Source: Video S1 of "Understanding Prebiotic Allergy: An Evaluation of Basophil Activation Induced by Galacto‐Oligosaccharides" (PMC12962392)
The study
GOS are small prebiotic carbohydrates added to infant formula, and some people are allergic to them. The authors purify blood basophils from GOS-allergic subjects and from atopic controls, add GOS or other stimuli, and film the cells by time-lapse confocal microscopy to ask how such small molecules might act on basophils and whether other cells are needed.

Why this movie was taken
It follows one basophil from a GOS-allergic subject, with 1 mg/mL GOS added at T = 0, in BSA-supplemented medium. Green is anti-CD63 antibody (activation marker at the cell surface). Magenta is sulforhodamine-avidin (Av.SRho), which detects secretory granules released during exteriorization. Cyan is anti-CD41 (platelets). The grey background appears to be a transmitted-light image; the paper does not say. Single panel, one frame about every 23 s, printed clock 00:00 to 20:02 min. Scale bar 5 µm.

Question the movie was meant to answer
Do the CD63, avidin and platelet signals on or around this basophil change after GOS is added, and if so when and where, and does the cell touch any other cell?

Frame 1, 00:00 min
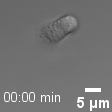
A human blood basophil stores histamine and proteoglycan-rich matrix in granules whose membranes carry CD63. Classically, an allergen activates the cell by crosslinking IgE on FcεRI, which drives Syk and calcium signalling until granules fuse with the plasma membrane. Fusion puts CD63 on the surface, where the antibody can bind it, and exposes the anionic granule matrix, which binds avidin. GOS pose a puzzle because such small sugars need at least two IgE-binding sites, or a carrier, to crosslink receptors. The experiment therefore asks whether this allergic subject's basophil responds with BSA as the main added protein, and whether a partner such as a CD41-bearing platelet is needed.

At GOS addition the basophil looks resting with respect to secretion: neither CD63 nor avidin is detectable on it, so no granule contents are visibly exposed. It is not rounded, though. It is elongated, about 12 by 7 µm, with a smooth, rounded end and an irregular, thin, ruffled opposite end, suggesting a polarized, probably crawling cell; one frame cannot say which end leads. The coarse texture in its body probably reflects granules and the lobed nucleus. No CD41 signal or other cell touches it in this field.

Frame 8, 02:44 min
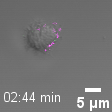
Within two to three minutes of GOS addition, the basophil reorganizes its cortex, stops advancing and then begins exteriorizing granules. It draws in its smooth end and rounds up by about 00:47, then forms ruffles and short projections, consistent with actin remodelling on activation. The ruffled side moves forward by roughly 5 µm, nearly all of it by 01:34, so it probably was the leading end, although passive drift could contribute. The advance has therefore largely stalled just before secretion becomes visible.

Clear avidin puncta appear at 01:57, then multiply and brighten through 02:44, mostly along the margin opposite the advancing side. This pattern suggests successive local fusions, with anionic matrix staying at the openings where avidin binds it. Polarized secretion would explain the bias, but one optical plane could miss other sites. CD63 remains limited to a few specks, the clearest lying among the avidin sites; perhaps little granule membrane is exposed yet, or antibody binding lags.

No CD41 signal or touching cell is visible, so secretion starts without visible platelet contact. IgE crosslinking would fit this delay, but the movie does not test it.

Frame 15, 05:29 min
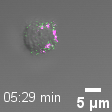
The basophil now displays CD63 around much of its circumference, while exposed granule matrix stays concentrated on the side where secretion began. CD63 specks increase from 03:08 beside avidin sites, especially along the upper margin, and by 05:06 they also dot the opposite, avidin-poor margin. This supports the lag suggested earlier. CD63 probably enters with granule membrane and spreads laterally while antibody accumulates, whereas the poorly soluble matrix stays at the openings. Alternatively, CD63-bearing vesicles lacking avidin-binding matrix may fuse elsewhere; 23-second sampling cannot separate these.

The avidin puncta grow and gather into a few larger patches, with a continuous strip along the secreting margin by 04:42. Further fusions nearby, granule-to-granule fusion or clustering of exposed matrix could each produce this.

The cell also loses most of its fine projections and becomes smoother and rounder, about 11 µm across, so cortical actin is probably reorganizing again. It shows no CD41 signal or touching cell, so the response spreads without visible platelet contact.

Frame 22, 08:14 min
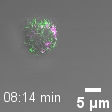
The basophil keeps adding detectable CD63 while its main sites of exposed granule matrix change little, so the two signals now separate in time as well as place: between 05:29 and 08:14 CD63 signal roughly triples, whereas avidin signal rises by only about a fifth. CD63 thickens steadily around the rim and, from about 07:04, increasingly dots the cell face. By 08:14 it is densest along the upper margin, beside and partly overlapping avidin patches. This strengthens the idea that granule membrane enters near the secretion sites and spreads, although continued antibody binding or fusion of matrix-poor vesicles could also contribute. CD63 over the face could lie on surface membrane grazed by the optical plane, or in compartments connected to the surface or internalized.

The large avidin patches persist on the original side, reshaping modestly, which suggests tethered matrix and little large-scale new exposure. A few faint avidin specks over the cell body may mark small additional openings.

The cell stays about 11 µm across and in place, its squared upper corner rounding off, with no visible CD41 signal or touching cell.

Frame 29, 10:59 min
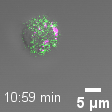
The basophil is now extending CD63 across its face while its main secretion site holds its position. CD63 thins from the face around 09:25, then dots it densely from 10:12 to 10:59; a shift in focal plane may exaggerate this change. The large avidin patch stays on the original margin as a compact, bright strip, and total avidin signal barely changes, which fits tethered matrix rather than large new openings. The lower patch also persists but drifts about 1 µm inward, away from the margin where it formed, so its matrix is tethered to something that can move, perhaps membrane carried by cortical flow. Smaller avidin puncta over the upper body could mark minor openings.

The margin opposite the main avidin strip remains smooth and carries only sparse CD63. This qualifies the earlier idea of simple lateral spread: a freely diffusing membrane protein could probably cross a cell this size within minutes. Cortical actin, tetraspanin clustering or antibody crosslinking may slow CD63, or vesicles may keep fusing mainly on the secreting half.

No CD41 signal or touching cell is visible, so the response continues without detectable platelet contact.

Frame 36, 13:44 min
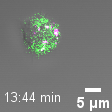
The basophil is still raising its surface-accessible CD63, and CD63 now increasingly coincides with the exposed granule matrix. CD63 fluctuates locally between frames, but from 12:34 it forms denser fields over the upper and lower body, and by 13:21 to 13:44 it overlaps much of the main avidin patches. By then about four-fifths of the avidin area carries CD63, against about half of the membrane around it, so the overlap exceeds the general spread. Antibody may be reaching granule membrane around the retained matrix, or nearby fusions may be adding more CD63; signals stacked in depth could also overlap.

The main avidin strip contracts into a compact patch by about 12:34, while the lower patch and upper puncta persist. Matrix probably condenses or gathers with the underlying membrane, although a focal shift could contribute. No large new patch appears, yet total avidin signal rises by about a fifth, mostly from 12:34, so modest further exposure or slow avidin entry probably continues.

The opposite margin remains CD63-poor, so polarity outlasts the secretory burst, consistent with restricted CD63 movement or biased delivery. No CD41 signal or touching cell is visible.

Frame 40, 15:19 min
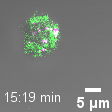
The basophil gains about a quarter more CD63, gathering much of it into dense fields at its periphery, and begins to show it on the side that had been nearly bare. At 14:08 CD63 still dots the face fairly evenly. From 14:32 it thins over the central and upper face and concentrates along the upper margin, the lower body and, by 14:55 to 15:19, the secreting margin just below the main avidin patch. Tetraspanin clustering, antibody crosslinking or local membrane delivery could do this, though a focal shift toward the cell's middle would also favour the rim.

The body is changing shape too. It has lengthened to about 14 µm parallel to the secreting margin, from about 11 µm at 08:14, and the opposite margin flattens from convex to nearly straight, so the cortex is probably contracting there while the poles extend.

The main and lower avidin patches hold their places, again suggesting tethered matrix. A small avidin punctum in the lower body toward the opposite margin, faint at 14:08, persists through 15:19 with CD63 around it, so a minor late opening there is plausible. The upper part of that margin stays CD63-poor.

No CD41 signal or touching cell is visible.

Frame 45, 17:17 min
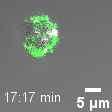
The basophil starts to draw its inner matrix sites together while it continues to accumulate CD63. The patch from the lower margin shifts about 1 µm toward the cell centre by 15:42, and the upper inner sites move down to meet it. Avidin signal over the central face nearly doubles by 17:17, while the main marginal patch stays fixed and about equally bright. Exposed matrix is therefore not immobile everywhere: cortical flow could carry the membrane holding it, or endocytic recapture could pull it in, and some late exposure may add to it. The nearest inner site and the main patch become nearly continuous, with increasing CD63 overlap.

CD63 flickers locally but stays dense along the upper margin, and by 17:17 it also forms a thick band from the lower pole up to the main avidin patch. Tetraspanin clustering, antibody crosslinking or further membrane delivery could build this band, though its sharp rise in one frame may partly reflect focus.

The upper part of the opposite margin still has little CD63. From 16:29 the body edge itself turns slightly concave there in the transmitted image, so the notch reflects real local retraction, probably actomyosin contraction. The small late punctum reappears intermittently. No CD41 signal or other cell is seen on the basophil.

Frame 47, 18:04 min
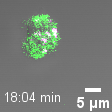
The basophil mainly redistributes its detectable CD63, with little net gain in two frames, while its inner matrix sites keep closing on one another. The dense CD63 band between the lower pole and the main avidin patch breaks into scattered puncta by 17:40, while CD63 spreads over the lower body and central face by 18:04. The band was therefore not a stable membrane domain. Lateral redistribution or endocytosis could disperse it, but a focal shift from the cell's middle toward its surface explains the quick change at least as well. CD63 stays dense at the upper pole and sparse along the upper margin opposite the main patch, so that polarity persists.

The main avidin patch separates again from its inner neighbour by 18:04, so their near-continuity was not lasting fusion. The inner neighbour instead moves toward the other sites on the central face, which favours transport of matrix with its membrane toward the cell centre. These inner sites now overlap more with CD63, consistent with matrix held at granule-derived membrane, though signals stacked in depth could contribute. An avidin punctum recurs near the opposite margin but shifts by 1 to 2 µm, so it may not be one fixed opening.

No CD41 signal or other cell is seen on the basophil.

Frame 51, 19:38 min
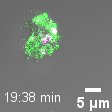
The basophil retracts the side opposite its main matrix patch and gathers its inner matrix sites into one central cluster. The body edge there moves inward by about 1 µm between 18:27 and 18:51, in the transmitted image as well as in CD63, giving a kidney shape that persists at 19:38; in all it now lies 2 to 3 µm inside its position at 12:10. Actomyosin contraction probably drives this. Sparse CD63 specks and faint texture remain 2 to 4 µm beyond the edge, so a thin lamella, bleb or retraction fibres may have been left outside.

From 18:27 the upper and lower inner avidin sites, which started up to 6 µm apart, join and stay joined. Convergence on membrane flow or recapture toward the cell centre would fit; a focal shift alone would not move separate sites toward one another. The main patch stays put, compact and strongly overlapping CD63.

The concave edge is dotted with CD63, and the avidin beside it brightens into a short strip at 19:14 before shrinking by 19:38. A late opening or gathered matrix would fit. CD63 still creeps upward overall.

A CD41 signal appears intermittently about 16 µm away, cut by the field's edge so that its size is unknown. Nothing visibly touches the basophil.

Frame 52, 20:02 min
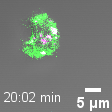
The basophil ends the recording still secretion-positive, with CD63 and exposed granule matrix both retained and at their highest levels. CD63 becomes dense across the lower pole within this single 23-second step. New membrane delivery or clustering could contribute, but the similar band at 17:17 dispersed within a frame, so a focal shift is at least as likely. The kidney-shaped body persists, with only sparse specks beyond the retracted edge.

The main avidin patch and the central cluster hold position in this step, and the lower site is compact within the CD63-rich pole. The avidin at the notch splits into smaller spots, leaving a late opening there unproven.

Over 20 minutes, avidin exposure begins locally by about two minutes, CD63 builds to the end, and inner matrix sites converge late, with no visible cell or platelet contact; the CD41 signal stays remote at the field's edge. Platelet contact therefore appears unnecessary for this cell's response. That fits earlier flow cytometry in which GOS raised CD63 on purified basophils, though less sensitively than in whole blood [PMC8974727]. The movie alone cannot show that GOS caused the response, rule out soluble factors or reveal how GOS engages IgE.

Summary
Basophils store histamine in granules with CD63-bearing membranes and an anionic matrix. When granules fuse with the plasma membrane, antibody can bind the CD63 and avidin the matrix. In allergy, crosslinked IgE on FcεRI classically triggers this through Syk and calcium.

At 00:00 this basophil is elongated and unlabelled. It rounds up by about 00:47 and stops advancing by about 01:34, probably through cortical actin remodelling. Matrix is first exposed at 01:57, mostly opposite the advancing ruffled side, and gathers into patches by 04:42. Avidin signal then rises little until about 12 minutes. CD63 begins as a few specks, increases from 03:08, reaches much of the rim by 05:29 and keeps building to the last frame, probably by spreading from granule membrane or through further fusions. From about 12:34 avidin rises again, by more than half by the end. The main marginal patch stays fixed, but inner sites move 2 to 3 µm toward the cell centre and form one cluster from 18:27. The body also lengthens from about 11 to 14 µm and, late on, retracts the side opposite the main patch by 2 to 3 µm, giving a kidney shape. Both signals persist at 20:02, although local CD63 flicker may partly reflect focus.

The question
Yes, CD63 and avidin both change. Both are absent at 00:00; avidin appears locally at 01:57, and CD63 builds mainly from 03:08. By 08:14 CD63 occupies much of the rim and face, and by 13:44 to 20:02 it overlaps most matrix sites. CD41 never appears on the basophil, and no cell visibly touches it; the only CD41 is a remote signal late in the movie, cut by the field's edge.

The movie answers this clearly for the one cell in view, within its optical plane. It answers the wider question only partly: without an untreated or control-subject cell, it cannot prove that GOS caused the response, exclude soluble help from other cells, or show how GOS engages IgE. Earlier flow cytometry likewise found that GOS raises CD63 on purified basophils, though less sensitively than in whole blood [PMC8974727].

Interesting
1. The cell rounds up over a minute before visible secretion, and its advance stalls just before the first avidin. Cytoskeletal signalling may precede fusion, or the cell may simply have been moving. Confidence is moderate for the order, low for the cause. Test: image calcium and F-actin together at 1–2 s intervals, with vehicle controls and Syk or actin inhibitors.

2. Secretion starts opposite the advancing side, and that advancing side stays CD63-poor and later retracts. Migration polarity may direct granules, and cortical barriers or antibody crosslinking may restrict CD63. Confidence is moderate for the asymmetry, high for the retraction, low for the mechanism. Test: three-dimensional imaging of many cells, with photobleaching recovery, myosin inhibition and monovalent anti-CD63 Fab.

3. Matrix stays for over 15 minutes, yet the inner sites converge and brighten while the main patch does not move. Membrane flow may gather open granules, or the cell may be recapturing them; late openings could add signal. Confidence is high for persistence and convergence, low for the cause. Test: add a membrane-impermeant quencher or a second avidin colour late, use a pH-sensitive granule reporter, and block actin or dynamin.

